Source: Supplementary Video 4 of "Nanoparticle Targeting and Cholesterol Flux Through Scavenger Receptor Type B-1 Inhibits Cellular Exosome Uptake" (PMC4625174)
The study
The authors work with cultured human A375 melanoma cells and a synthetic nanoparticle that mimics high-density lipoprotein (HDL NP: a 5 nm gold core coated with phospholipids and apolipoprotein A-I). They test what this particle does to the HDL receptor SR-B1, to cholesterol movement and to the uptake of exosomes.

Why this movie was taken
To measure the receptor's behaviour in treated cells. Live A375 cells stably express GFP-SR-B1 (shown in grey; brighter means more tagged receptor signal) and were treated with 30 nM HDL NP for 24 hours before filming. The nanoparticles themselves are not shown. This is the segmented version of Supplementary Video 2: the red outlines are drawn by software around the GFP-SR-B1-positive domains it detected, and are not a fluorescent marker. Single panel, confocal time-lapse, one frame every 2 s for 2 min (61 frames). No clock or scale bar is printed in the frames. The matching untreated movie is a separate file (Supplementary Video 3).

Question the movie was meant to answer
What are the size, brightness and movement of GFP-SR-B1 domains in cells treated with HDL NP?

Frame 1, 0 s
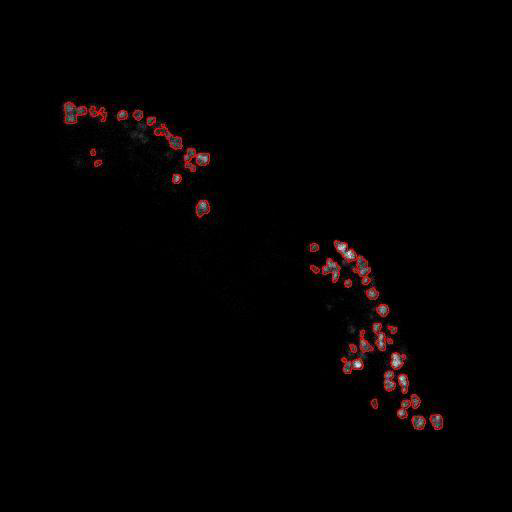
These melanoma cells carry SR-B1, a membrane receptor that docks HDL and lets cholesterol pass between the particle and the cell in both directions. In other cells SR-B1 has been placed in caveolae, which are cholesterol-rich membrane pits (PMC2483703), and in an endothelial line at the surface and, with HDL present, also in endosomes (PMC11585690). The HDL mimic displays apolipoprotein A-I, through which it can engage the receptor, but gold fills the core where natural HDL stores cholesterol ester. The experiment asks whether a day of this engagement changes receptor clustering and mobility, which could in turn affect exosome uptake.

After 24 hours of treatment, GFP-SR-B1 is gathered into discrete domains rather than spread evenly. They line two curved bands. The unsegmented recording of the same field, averaged over time, faintly outlines two touching cells, each with its own nucleus, and each band lies between a nucleus and one side of its cell. Smaller groups sit just inward, and the isolated domain between the bands lies beside the upper cell's nucleus, not at a margin. Receptor content varies: some domains are compact and bright, others dim, and several touch to form clumps that the software outlines together. A few faint patches go unoutlined, so the weakest pools escape measurement. At least one rounded domain in the upper band has a dim centre and a brighter rim, as a hollow vesicle would. So some of these domains are probably endosomes, while compact ones could still be plasma-membrane clusters. One frame says nothing about movement, and without the untreated movie this pattern cannot be credited to the nanoparticle.

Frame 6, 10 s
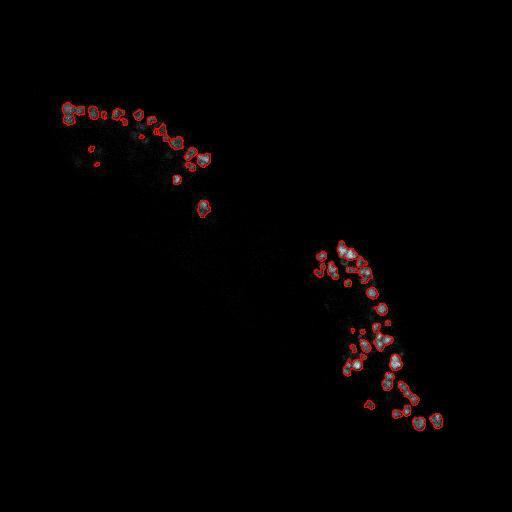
Over these 10 s most GFP-SR-B1 domains jostle in place rather than travel. The brightest clusters along the cell margin, and the isolated one between the two bands, keep their neighbours and much of their signal. That suggests confinement, perhaps by the cortical actin meshwork if they are membrane clusters, or by tethering if they are endosomes.

A minority move further. One domain in the inner group shifts steadily toward the margin by about its own width. Near the far end of the lower band, a domain dims within the first 4 s, lengthens, then shifts along the margin until it shares an outline with its neighbour. A small domain nearby likewise joins a brighter cluster by 6 s. Contact closer than the microscope can resolve would look the same as fusion, and the dimming could be receptor leaving the focal plane. Small, faint domains flicker near the detection threshold, so their comings and goings say little about receptor assembly.

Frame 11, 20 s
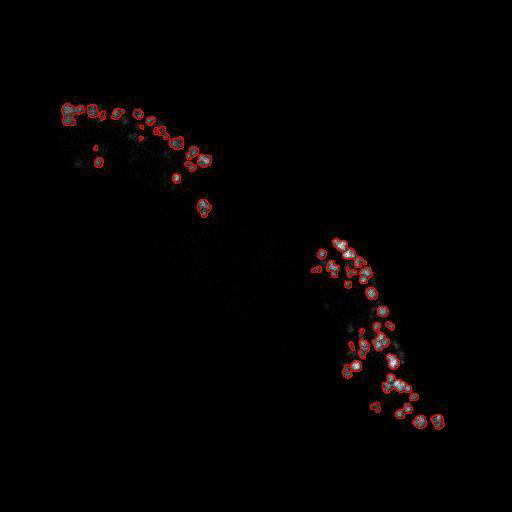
Most GFP-SR-B1 domains remain confined, but two clumps in the lower band rearrange, showing that some neighbours are separate units in loose contact. At the band's upper tip, the bright pair stretches by 16 s, then resolves into two domains by 20 s as the outer one slides away along the margin and its partner stays nearly still.

Further down, the domain that had come to share an outline with its neighbour becomes brighter and more compact, then moves inward between 16 and 20 s until it touches another pair, leaving a small domain behind. This weakens fusion as the explanation for the earlier joining, although fission after a brief merger remains possible. The brightening could be receptor gathering or the domain moving into focus. Such short, directed shifts would suit endosomes pulled by motors, but dragging by the cell cortex could look similar.

In the upper cell region, a faint inner spot becomes a rounder, brighter domain by 16 s and persists, probably by rising into the focal plane.

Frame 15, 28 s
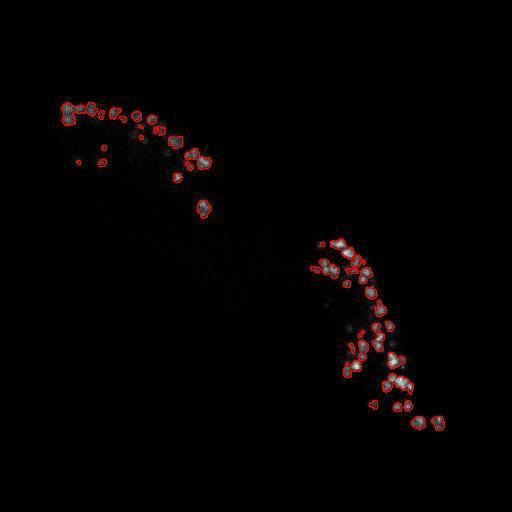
Confinement still dominates along both margins, but several inner GFP-SR-B1 domains now drift steadily. Inside the lower band, a domain near the upper tip moves about its own width toward that tip while shrinking and dimming. In the upper region, a small domain and its brighter neighbour shift the same way, the smaller one further, while nearby margin domains barely move. Whole-cell drift therefore cannot explain it; motor-driven endosomes or local cytoplasmic flow could. The dimming is probably movement out of focus, though receptor loss remains possible.

Contacts keep turning over. Far down the lower band, a small domain approaches the bright clump and shares its outline by 26 s, while a touching pair just beyond separates by 28 s. An inner clump spreads into a short chain. The bright margin domain's new side lobe at 22 s arises where a faint patch already lay, so it is probably existing receptor coming into focus rather than new assembly.

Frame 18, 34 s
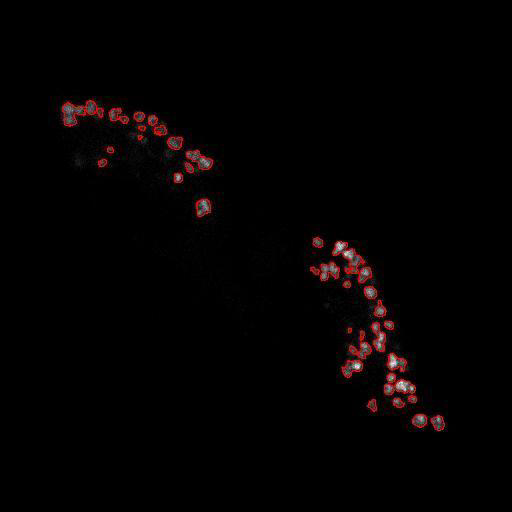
Margin domains of GFP-SR-B1 stay confined, while two inner domains help sort the earlier explanations. The one near the lower band's upper tip, which had been shrinking and dimming, grows rounder and brighter again by 32-34 s. Fast recovery favours movement through the focal plane over receptor loss. In the upper region, the small domain that had drifted alongside its brighter neighbour keeps moving by about its own width while that neighbour stays put. This weakens local cytoplasmic flow and suits separate carriers, probably endosomes on motors, although the cytoskeleton is not visible.

Contacts remain reversible. Far down the lower band, the bright clump parts from two inward neighbours by 32 s. Just beyond, a pair becomes one elongated outline as a small domain appears beside the clump's tail, but in 2 s steps receptor exchange cannot be told from reshuffled positions. The isolated domain beside the upper cell's nucleus rearranges its lobes without travelling, consistent with several unresolved units held together, and has brightened by about 15% since 28 s.

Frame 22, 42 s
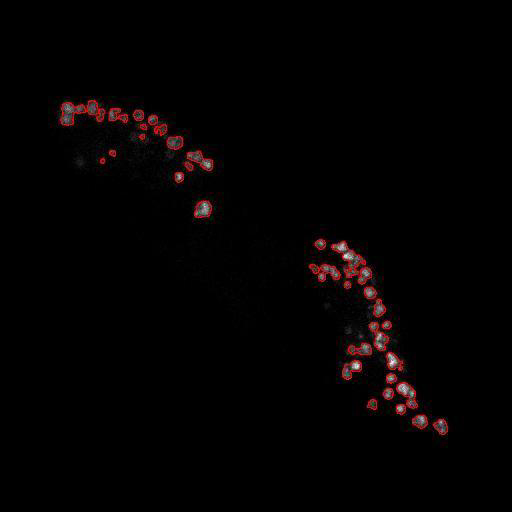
Several neighbouring GFP-SR-B1 domains now shift together. Far down the lower band, the bright clump and three nearby domains move toward the band's far end, most of them by up to half a domain width, mainly between 34 and 40 s. A domain just ahead of the group and another just inward stay nearly still. Such local co-movement suggests a shared support, perhaps a moving stretch of cortex or common cytoskeletal tracks, so the independent carriers favoured earlier cannot explain all the motion.

One of these domains lengthens and becomes two-lobed by 38 s, then rounds up brighter at its leading side by 42 s. That could be an unresolved pair realigning or one domain moving into focus. Further up, the side lobe of a bright domain thins and nearly vanishes, by focus loss, merger or receptor loss.

The isolated domain beside the upper cell's nucleus stays in place but brightens by a further fifth, while the upper band as a whole barely changes and no separate domain is seen joining it. It could be turning more of itself into focus, or gathering receptor from carriers too faint to see.

Two faint inner domains lose their outlines but remain as dim patches, so they did not disassemble. The upper band stays largely confined.

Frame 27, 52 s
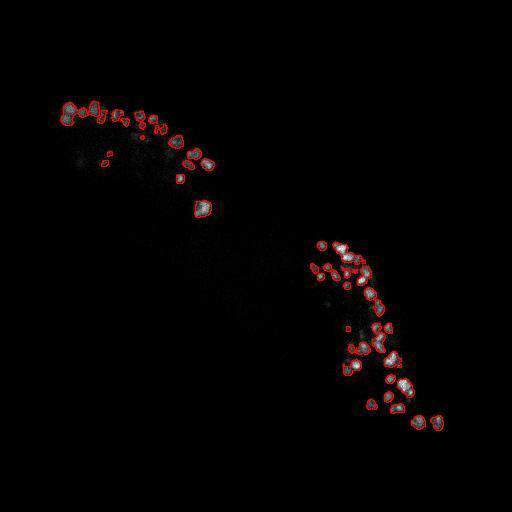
The coordinated shift far down the lower band has ended: the bright clump holds its place, while the two GFP-SR-B1 domains at the very end move slightly back toward it, the outermost by about a third of its width. Sustained one-way cortical flow is therefore unlikely; a brief cytoskeletal tug followed by renewed tethering fits better.

Nearer the upper tip, a touching margin pair swaps brightness. The larger partner is brighter at 42 s, the pair shares one outline by 44 s, and the smaller partner is brighter from 48 s onward. Receptor could have passed between them, but opposite movements through focus or reshuffling of unresolved units would look the same.

The isolated domain beside the upper cell's nucleus keeps brightening, by about 12% in these 10 s, still without travelling. In the same cell, the small inner domain that had outrun its neighbour turns back by about its own width by 48 s, as a carrier moved in both directions by motors might.

The inner chain separates into three domains by 46 s, and a touching pair in the upper band parts by 52 s, so contacts remain loose. A faint inner patch regains its outline at 44 s, supporting the earlier view that it had not disassembled. Most other domains remain confined.

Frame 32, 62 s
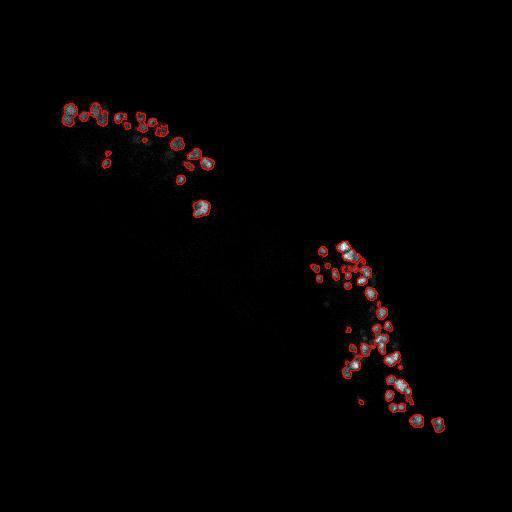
Most GFP-SR-B1 domains stay confined, but one inner domain near the far end of the lower band escapes abruptly. It holds its position until 58 s, then moves about its own width away from the margin by 62 s, shrinking and dimming. Such a pause followed by a run would suit an endosome released from a tether and pulled by a motor, probably also leaving focus; its margin neighbours do not follow.

Further up, an inner domain parts from its inward neighbour and becomes linked to both a margin cluster and the bright inner pair from 58 s. These thin bridges could be membrane tubules, but blur between close domains would look the same, so they do not establish receptor exchange.

Beside the bright clump's tail, a domain gains an outline at 58 s where a faint patch already lay, again favouring focus over new assembly. The upper-band pair that had parted shares an outline again, supporting reversible contact.

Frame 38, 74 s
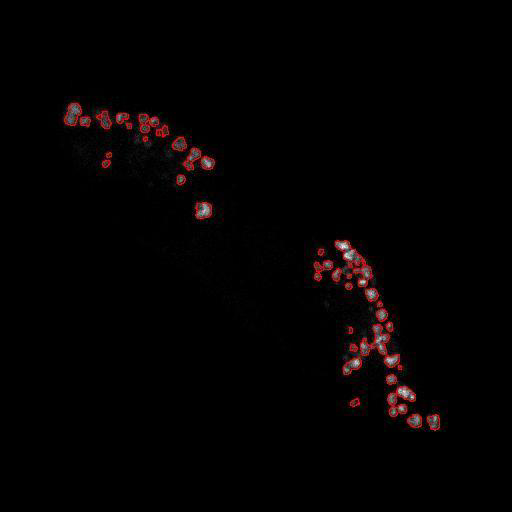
The inner domain that broke loose makes one more short run, then stops. It dims below detection at 64 s, reappears further from the margin at 66 s, and stays there to 74 s. Run-and-pause motion fits an endosome that detaches from its motor or is re-tethered, and recovery of its outline favours focus change over receptor loss.

Far down the lower band, the bright GFP-SR-B1 clump drifts again toward the band's end, by about half its width, while its neighbour behind stays still. Two inward neighbours follow slightly, but the outermost domain moves the opposite way, so local pulling fits better than uniform flow. The clump's tail is gone by 66 s, perhaps drawn in or out of focus.

The bridge to the bright inner pair breaks by 66 s, so any connection there was temporary. In the upper band, one partner of a touching pair fades gradually by 74 s; merger, focus loss and receptor loss remain possible.

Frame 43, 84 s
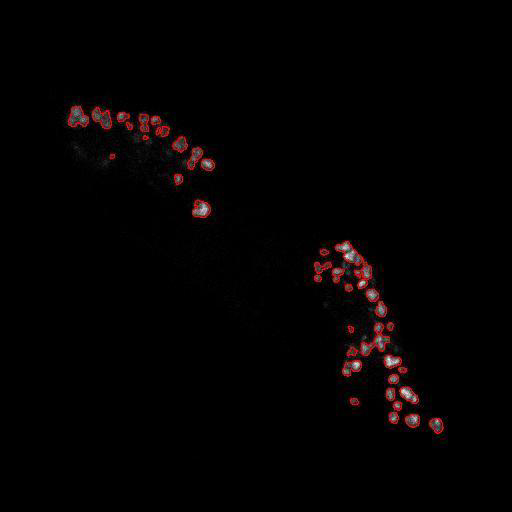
Pulling near the far end of the lower band stays local and changes direction. Two touching inward GFP-SR-B1 domains slide apart between 78 and 82 s, one toward the band's end and the other back toward the bright clump, while the outermost domain now moves outward, reversing its earlier shift. Neighbours moving oppositely within seconds again argue against uniform cortical flow; separate tethers or motors acting on each domain fit better.

Midway along this band, a domain moves about half its width toward a small neighbour and shares its outline from 76 s. Fusion is possible, but so is unresolved contact.

In the upper band, the partner that appeared to have faded by 74 s regains brightness by 78-80 s, making focus change likelier than receptor loss or permanent merger. A small inner domain there loses its outline by 84 s but leaves a dim patch. The inner domain that had run from the lower margin remains parked, consistent with re-tethering.

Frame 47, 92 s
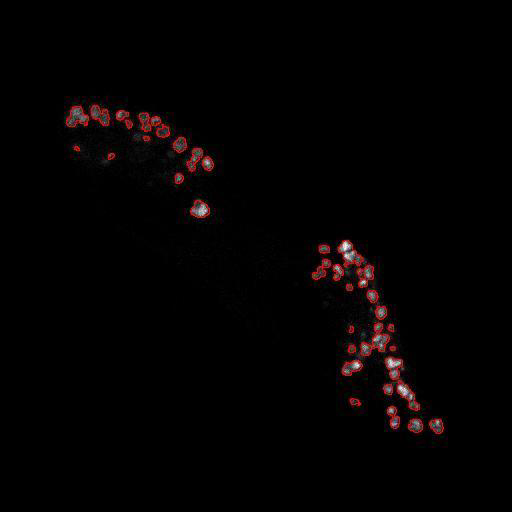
Tension near the far end of the lower band now separates the GFP-SR-B1 domains into two groups. Mainly between 86 and 90 s, the elongated bright clump and the small domain inward of it shift back toward the upper tip, while domains closer to the band's end move slightly the other way. Such divergence fits locally stretching cortex or separate cytoskeletal pulls.

As the clump retreats, a dim tail appears behind it at 88 s and becomes a rounded, attached domain by 90-92 s. The clump could be drawing out a membrane tubule or uncovering a partner that it had overlapped, though entry into focus would look similar. On its other side, a small domain closes on the next bright domain and shares its outline by 92 s.

Inside the upper tip, three dim domains swap partners: one pair parts by 88 s as one member joins the third, again favouring loose contact over fusion. Most of the upper band remains confined, and the inner domain that had run stays parked.

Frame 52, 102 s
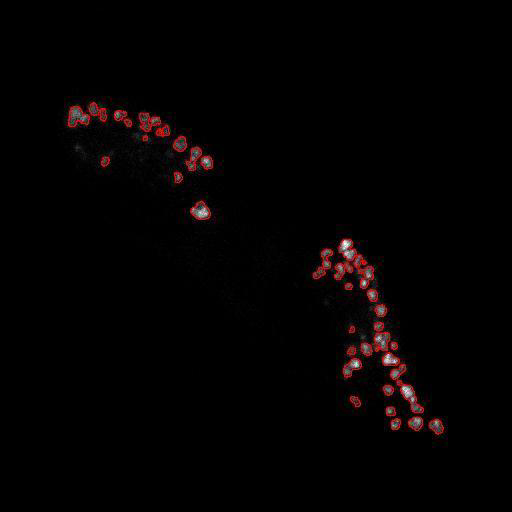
The margin near the far end of the lower band still behaves like a set of separately pulled GFP-SR-B1 domains. The bright clump gradually reverses its last shift and drifts back toward the band's end by roughly a third of its width. Its attached rear domain moves with it instead of being covered again, which weakens simple overlap and suggests a physically linked neighbour. The next bright domain toward the upper tip moves the opposite way and parts from its partner, which gains a marginward lobe where faint signal already lay. A small spot lies between that partner and the clump, either a separate domain or the remnant of a stretched link.

Inside the upper tip, a domain swings toward its neighbour and joins a three-member chain by 102 s, another reversible-looking contact. In the upper region, one inner spot fades while an adjacent faint patch brightens from 98 s, probably a change of focus rather than travel. Most other domains, including the one that had run, remain confined.

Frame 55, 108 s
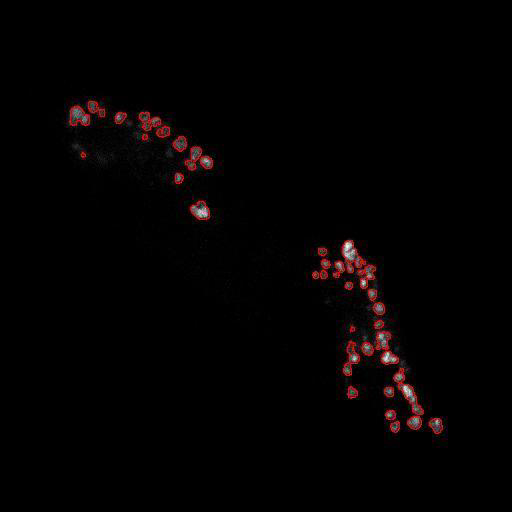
An inner GFP-SR-B1 domain near the far end of the lower band, probably the one that had run and parked, moves again. It shifts about its own width toward an inner pair, mostly by 106 s, and becomes rounder. This suits renewed motor transport or release from a tether more than permanent anchoring. The brighter member of that pair shifts the same way, away from its partner, and shares an outline with a dim domain ahead by 108 s.

At the nearby margin, the small domain moves back toward the bright clump, whose outline takes in the spot between them. This fits an elastic link drawing them together, though unresolved contact remains possible. Its marginward lobe fades to a dim patch, probably leaving focus.

Inside the upper tip, the chain comes apart into four domains by 108 s, confirming loose contact. The bright tip pair instead compacts into one outline, but a dim cleft remains, so fusion is not shown. Most of the upper band's margin stays confined, but two touching domains near its outer end slide outward together, by about a third of a domain width here, continuing a slow movement that began around 90 s.

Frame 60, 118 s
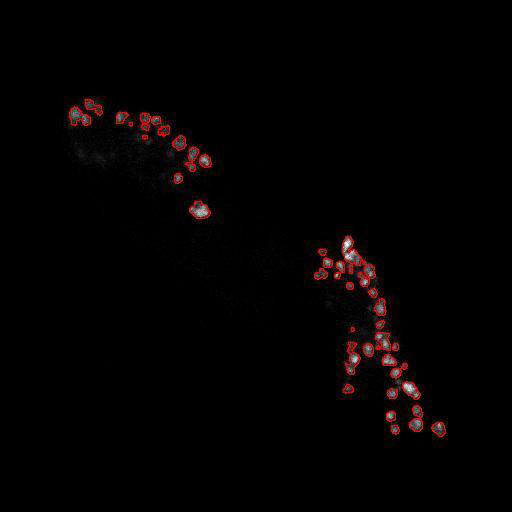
The GFP-SR-B1 links near the far end of the lower band do not hold. The bright clump becomes shorter and more compact, and by 114 s it has parted from the rear domain that had followed it, which barely moves. On its other side, the small domain pulls away by about half its width toward the upper tip, and by 118 s only a dim spot remains between them. This weakens the physical tether and elastic link proposed earlier: temporary adhesion or shared cortical movement now fits as well, although a thin tubule could have snapped or left focus. Meanwhile the outermost domain moves further outward.

At the upper tip, the bright pair stretches apart again and its cleft deepens, so it had not fused. Midway along the lower band, one margin domain shrinks and loses about a fifth of its signal without moving, while its neighbour keeps its signal; focus loss or receptor loss could explain this. The inner domain that had run drifts back slightly, while its neighbours switch partners, again suggesting loose contact. Several small margin domains gain outlines where faint patches lay, probably by entering focus.

Most of the upper band's margin stays confined, but the two domains near its outer end keep sliding outward and have now moved about one domain width since 90 s. Slow, sustained movement at a margin shows that confinement there is not absolute.

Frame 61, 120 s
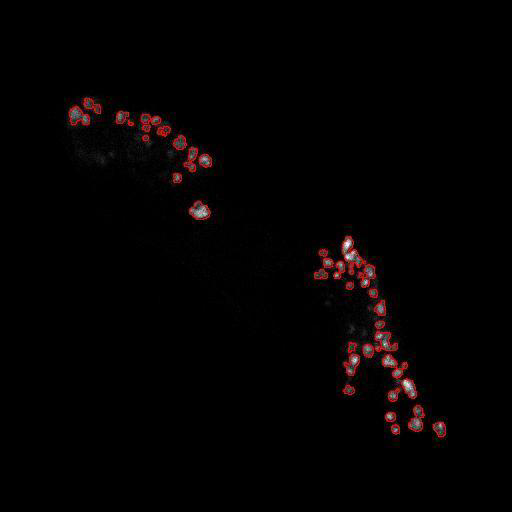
In this last 2 s step, GFP-SR-B1 domains mostly hold position, so confinement remains the main behaviour in these treated cells. The bright clump near the far end of the lower band shifts slightly back toward the upper tip, while the small domain that had pulled away edges toward it. If real, this small reversal fits local back-and-forth pulling better than steady transport, but a single step cannot show whether it continues.

One small inner domain loses its outline yet leaves a dim patch, and a margin domain joins its neighbour's outline, so detection and contact change without clear evidence of receptor loss or fusion.

Over two minutes, the receptor stayed in discrete domains that jostled, touched and parted, with a few short inner runs suggesting endosomes. Whether a day of HDL NP caused this confinement, perhaps by altering membrane cholesterol or receptor clustering, requires comparison with the untreated movie.

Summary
SR-B1 docks HDL and lets cholesterol pass between particle and cell. After a day of HDL NP, GFP-SR-B1 sits in discrete domains along one side of each of two touching melanoma cells, with smaller groups nearer the nuclei. At least one margin domain keeps a bright rim around a dim centre, so some are probably vesicles; others may be membrane clusters. Electron microscopy of A375 cells given similar particles found gold in early endosomes and multivesicular-like bodies (PMC4786789).

For the whole 120 s most domains jostled in place, which suggests tethering. Neighbours repeatedly touched and parted: the upper-tip pair separated by 20 s, and an inner chain joined by 102 s and came apart by 108 s. Domains far down the lower band shifted together at 34-40 s, then diverged at 86-90 s, so local, changing pulls fit better than steady flow. One inner domain paused, ran at 58-66 s, parked, and probably moved again by 106 s, as a motor-driven endosome might. In the upper band, two margin domains slid outward by about one domain width between 90 and 118 s. The isolated domain beside the upper nucleus brightened by about 60% between 30 and 60 s. Several other domains faded and recovered, which favours focus change over receptor loss.

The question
The movie answers this in relative units. Outlined areas span about tenfold, but large ones contain unresolved neighbours, and no scale bar allows absolute sizes. Brightness varies widely, and faint domains flicker around detection. Movement is mostly confined: over 10 s domains shift by a median of about 2 pixels, roughly a fifth of a domain width, and only about 2% of shifts exceed 8 pixels. In the untreated movie the domains are more scattered, the median shift is about 2.5 pixels and about 11% exceed 8 pixels, so the treated domains move less. The middle outlined domain has the same area in both movies; the largest 5% are bigger with HDL NP, about 200 against 120 square pixels. Mean brightness is similar, though display scaling may differ. This agrees with the authors' description of clustering and decreased movement, but it compares one field each. Exosome-treated cells, reported as unchanged, show a median as low as the HDL NP field and about 5% long shifts, so differences between cells may contribute.

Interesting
1. Inner domains make longer, pause-and-run moves than most margin domains, yet some margin domains look hollow. Both could be endosomes, held differently. Moderately sure of both observations, unsure of identity. Test with Rab5, Rab7 and CD63 markers, TIRF imaging and nocodazole.

2. Neighbouring margin domains far down the lower band move together, then apart (34-40, 86-90, 112-118 s). Local cortical contraction or separate cytoskeletal pulls could cause this. Fairly sure of the motion, unsure of the cause. Test by co-imaging F-actin and microtubules, and by inhibiting myosin II or actin assembly.

3. The isolated domain beside the upper nucleus grows and brightens at 30-60 s, then stays near that level, with little travel. The upper band gained only a few percent meanwhile. It could be a cluster of vesicles gathering receptor, or one turning into focus. Confident of the rise, unsure of receptor gain. Test with z-stacks, super-resolution imaging and photobleaching recovery, which would show whether receptor enters from outside.

